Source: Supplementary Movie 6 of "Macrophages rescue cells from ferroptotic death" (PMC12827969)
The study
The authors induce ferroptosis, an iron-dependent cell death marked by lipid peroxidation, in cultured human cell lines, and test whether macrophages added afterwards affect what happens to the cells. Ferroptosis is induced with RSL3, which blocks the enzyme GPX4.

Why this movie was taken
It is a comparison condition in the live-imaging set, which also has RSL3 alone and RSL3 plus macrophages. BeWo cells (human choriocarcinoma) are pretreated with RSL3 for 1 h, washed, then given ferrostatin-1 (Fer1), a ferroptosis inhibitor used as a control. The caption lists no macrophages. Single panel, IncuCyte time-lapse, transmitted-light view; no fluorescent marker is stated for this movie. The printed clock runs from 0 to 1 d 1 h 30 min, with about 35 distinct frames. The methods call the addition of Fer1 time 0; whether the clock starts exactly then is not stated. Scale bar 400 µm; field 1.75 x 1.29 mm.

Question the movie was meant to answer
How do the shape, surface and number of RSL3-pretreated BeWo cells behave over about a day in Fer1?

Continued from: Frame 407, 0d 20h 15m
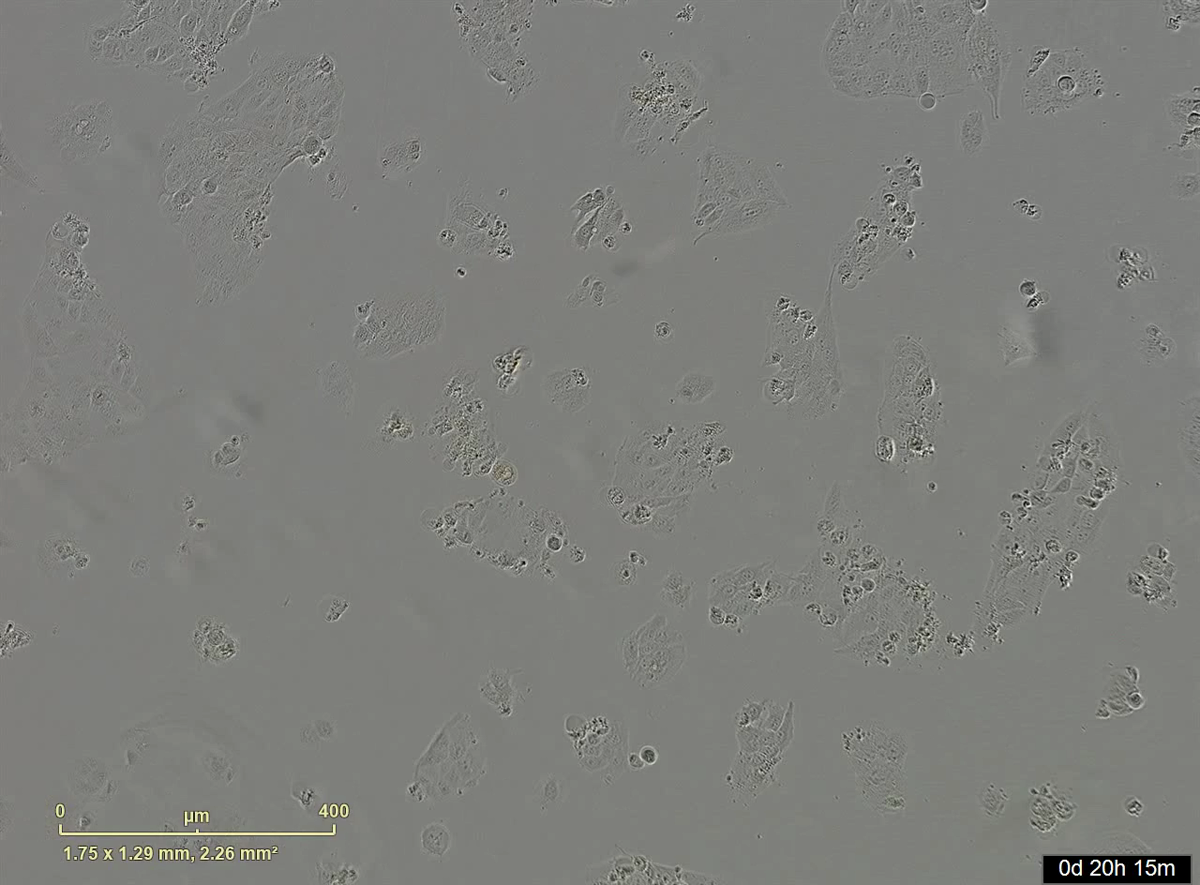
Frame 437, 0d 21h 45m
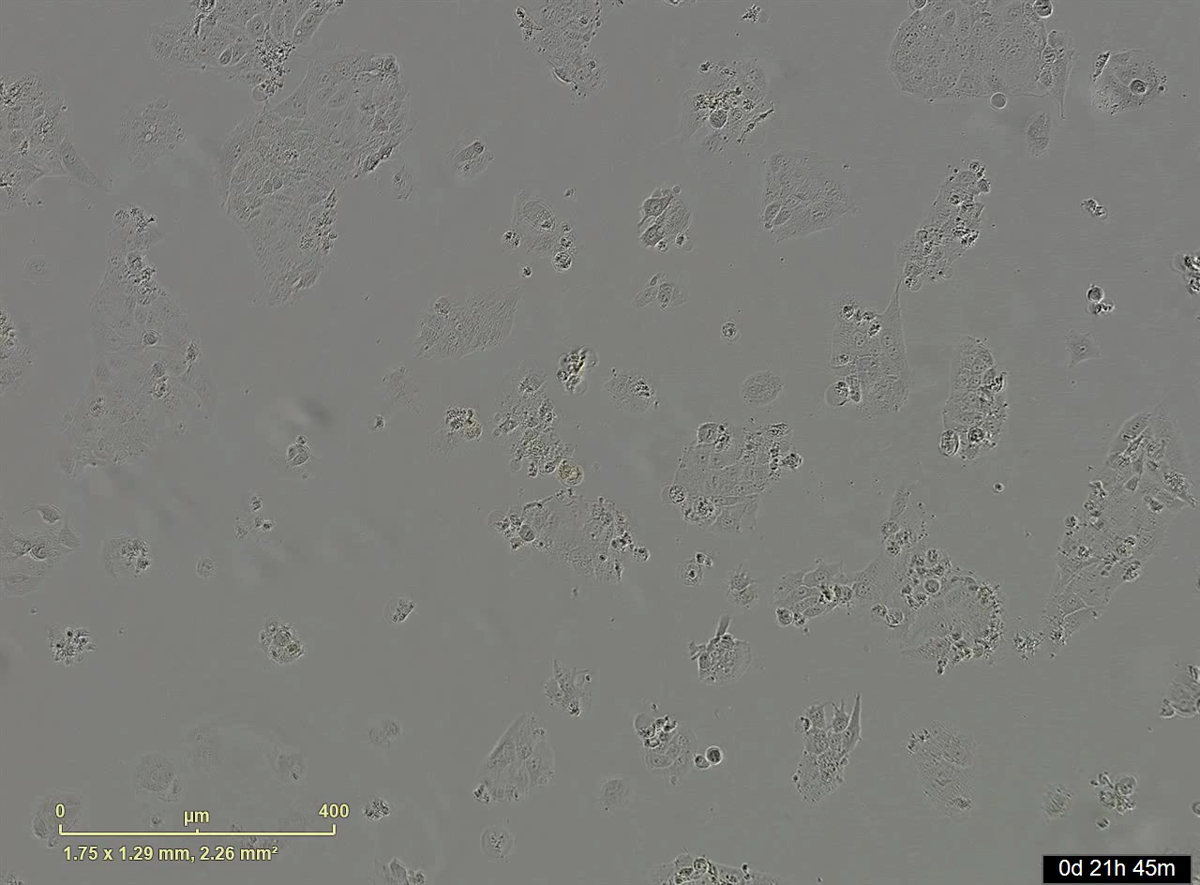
BeWo cells are still gaining and losing shape by separate routes nearly 22 h into the recording. A small lower mid-field island that was flat to 21 h has, by 21 h 45 min, pulled one side into a rough, dark ridge with stubby projections while its opposite margin stays thin and spread. That rapid change suggests cortical contraction and weakened adhesion in part of the island; transmitted light cannot tell stress from early injury. At the edge of the pointed central-right island, a smooth bubble has enlarged beside granular material. Membrane lifting off a failing cortex or water entry could explain it, while the adjoining cells remain flat and keep their thin link to the colony above.

Survivors elsewhere spread: the lone oval has broadened into a rounder flat body, further favouring viability, and the lower-right-of-centre island has drawn out a long pointed cell. The large right-edge island shows more flat sheet between fewer refractile bodies, through detachment or respreading. Injury remains local; another field shift prevents edge counts.

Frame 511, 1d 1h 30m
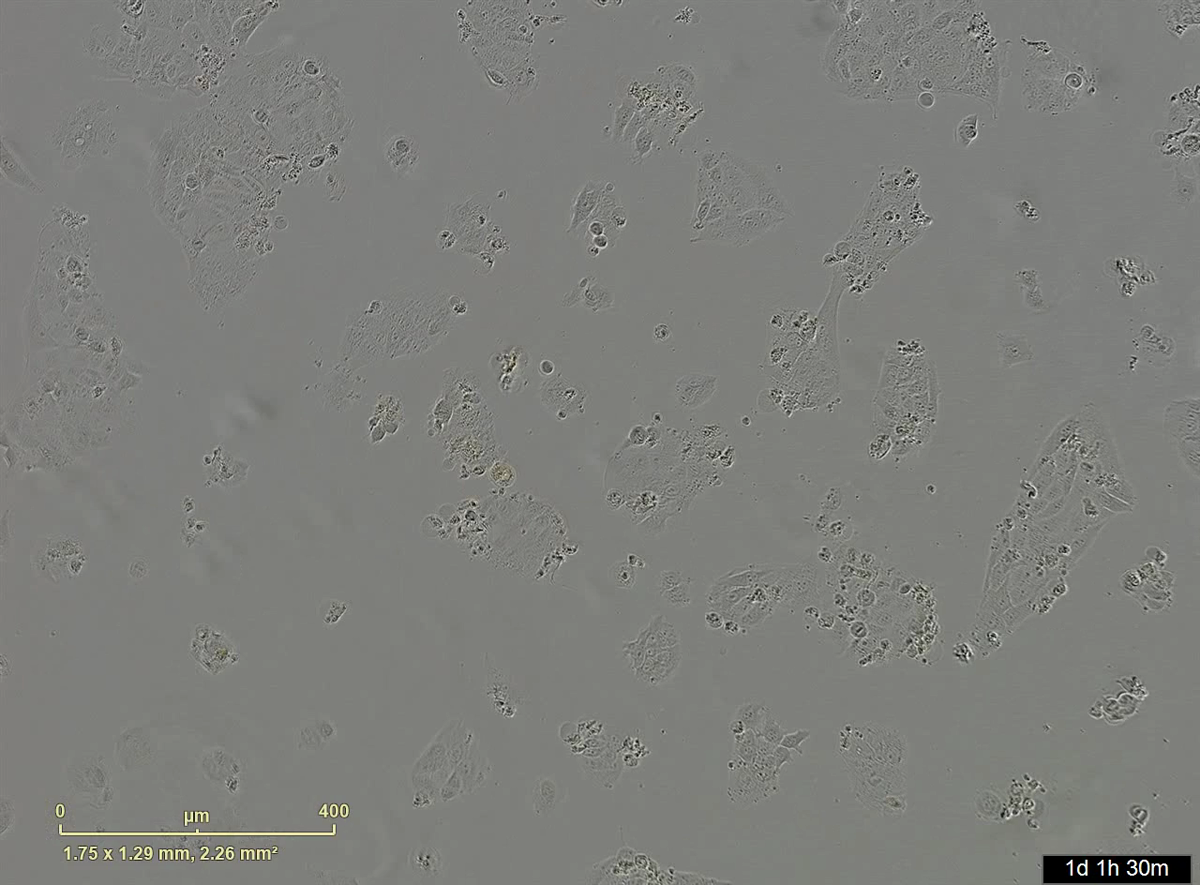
BeWo survivors finish the day still attaching and spreading, while single cells keep failing beside them. The lower mid-field island that contracted by 21 h 45 min was flat and pointed again by 23 h 15 min, and the sphere beside the spindle cell has given rise to two adjoining flat bodies, so both retained working adhesion and cortex. On a small colony above mid-field, a round cell at 1 d 0 h 45 min is two equal, smooth bodies by 1 d 1 h 30 min, probably a division. The thin link from the pointed central-right island has broadened into a strap, probably by cell spreading under tension.

That island's smooth bubble instead became a granular cluster by 23 h 15 min and then loose beads. Two round cells in the lower mid-field, smooth for many hours, also broke into beads by 23 h 15 min; neither case identifies the death route. Near the top right, a long-flat single cell contracted between 1 d 0 h and 1 d 1 h 30 min, and its fate is unknown.

Most colonies persist under Fer1 with scattered debris. In the RSL3-alone movie nearly all colonies had become clusters of swollen, clear-walled bodies by about 16 h, so the contrast supports restrained peroxidation here, though each condition is one field and cell numbers remain unmeasured.

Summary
BeWo cells grow as adherent epithelial islands whose membrane lipids depend on GPX4 to remove peroxides. RSL3 disables GPX4, while Fer1 traps the radicals that spread peroxidation. At 0 h most cells were flat and joined. From 45 min, scattered cells became granular, then blebbed and beaded. By 4 h 30 min several colonies carried beaded patches, and by 6 h one elongated island bore a sphere about 50 µm wide. These changes could be late ferroptosis, apoptosis or reversible contraction, which transmitted light cannot separate.

Other cells kept crawling, joining and respreading, so adhesion and actin still worked. Some probably divided: a round top-centre cell became two equal bodies by 8 h 15 min and two angular cells by 9 h, and a far-left cell did the same between 11 h 15 min and 12 h 45 min. Beaded patches mostly stayed as debris while living neighbours spread around them. Single cells still fragmented after 21 h, probably from lingering injury or another death route. By 1 d 1 h 30 min most colonies persisted as flat sheets studded with round bodies and beads.

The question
The movie answers partly. Shape and surface are clear: most islands stay attached and spread, with traceable borders, while a minority of cells round, bleb, balloon or break into beads. Compare 0 h, 4 h 30 min and 17 h 15 min with the last frame, where the large upper islands and the right-hand sheet remain broad despite debris. Colony-wide ballooning never appeared here. In the RSL3-alone movie, by contrast, nearly all colonies had become swollen, clear-walled bodies by about 16 h. The untreated movie shows flat islands growing and merging.

Number is not answered directly. By a texture threshold that also counts remnants, cells covered about 40% of this field at the start and 43% at the end, against 35% falling to 28% in RSL3 alone and 40% rising to 56% in the untreated field. Fer1 therefore goes with survival but not with normal growth, and death and division roughly balance in covered area. Each condition is a single field, and the field was displaced by about 100 µm at 16 h 30 min, 20 h 15 min to 21 h and the end, so edge counts are unreliable.

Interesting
1. Some contracted or rounded BeWo cells respread, as a small lower mid-field island did between 21 h 45 min and 23 h 15 min. In other cells, washing out a ferroptosis inducer and adding Fer1 let rounded dying cells recover and proliferate (PMC6602333), but ordinary contraction or mitosis would look similar. I am fairly sure of the reversal, not the cause. Single-cell tracking with a membrane-impermeant dye, a lipid-peroxidation probe and a chromosome marker would test this.

2. Some bodies last: a sphere about 40 µm wide on a mid-field colony stands where a flat tapered cell lay at 0 h and stays from 45 min to the end. It is probably an uncleared swollen corpse or blister, since mitosis would not last a day. My confidence is fairly high that it is one object, moderate on its nature. Nuclear and viability dyes would test this, and added macrophages would test clearance.

3. The two right-edge islands parted by 1 h 30 min around roughened cells, yet one flat sheet spans that region at the end. Survivors probably covered the damaged zone; division or cell fusion may contribute. My confidence is moderate. Nuclear and membrane reporters, with proliferation blocked, could distinguish them.

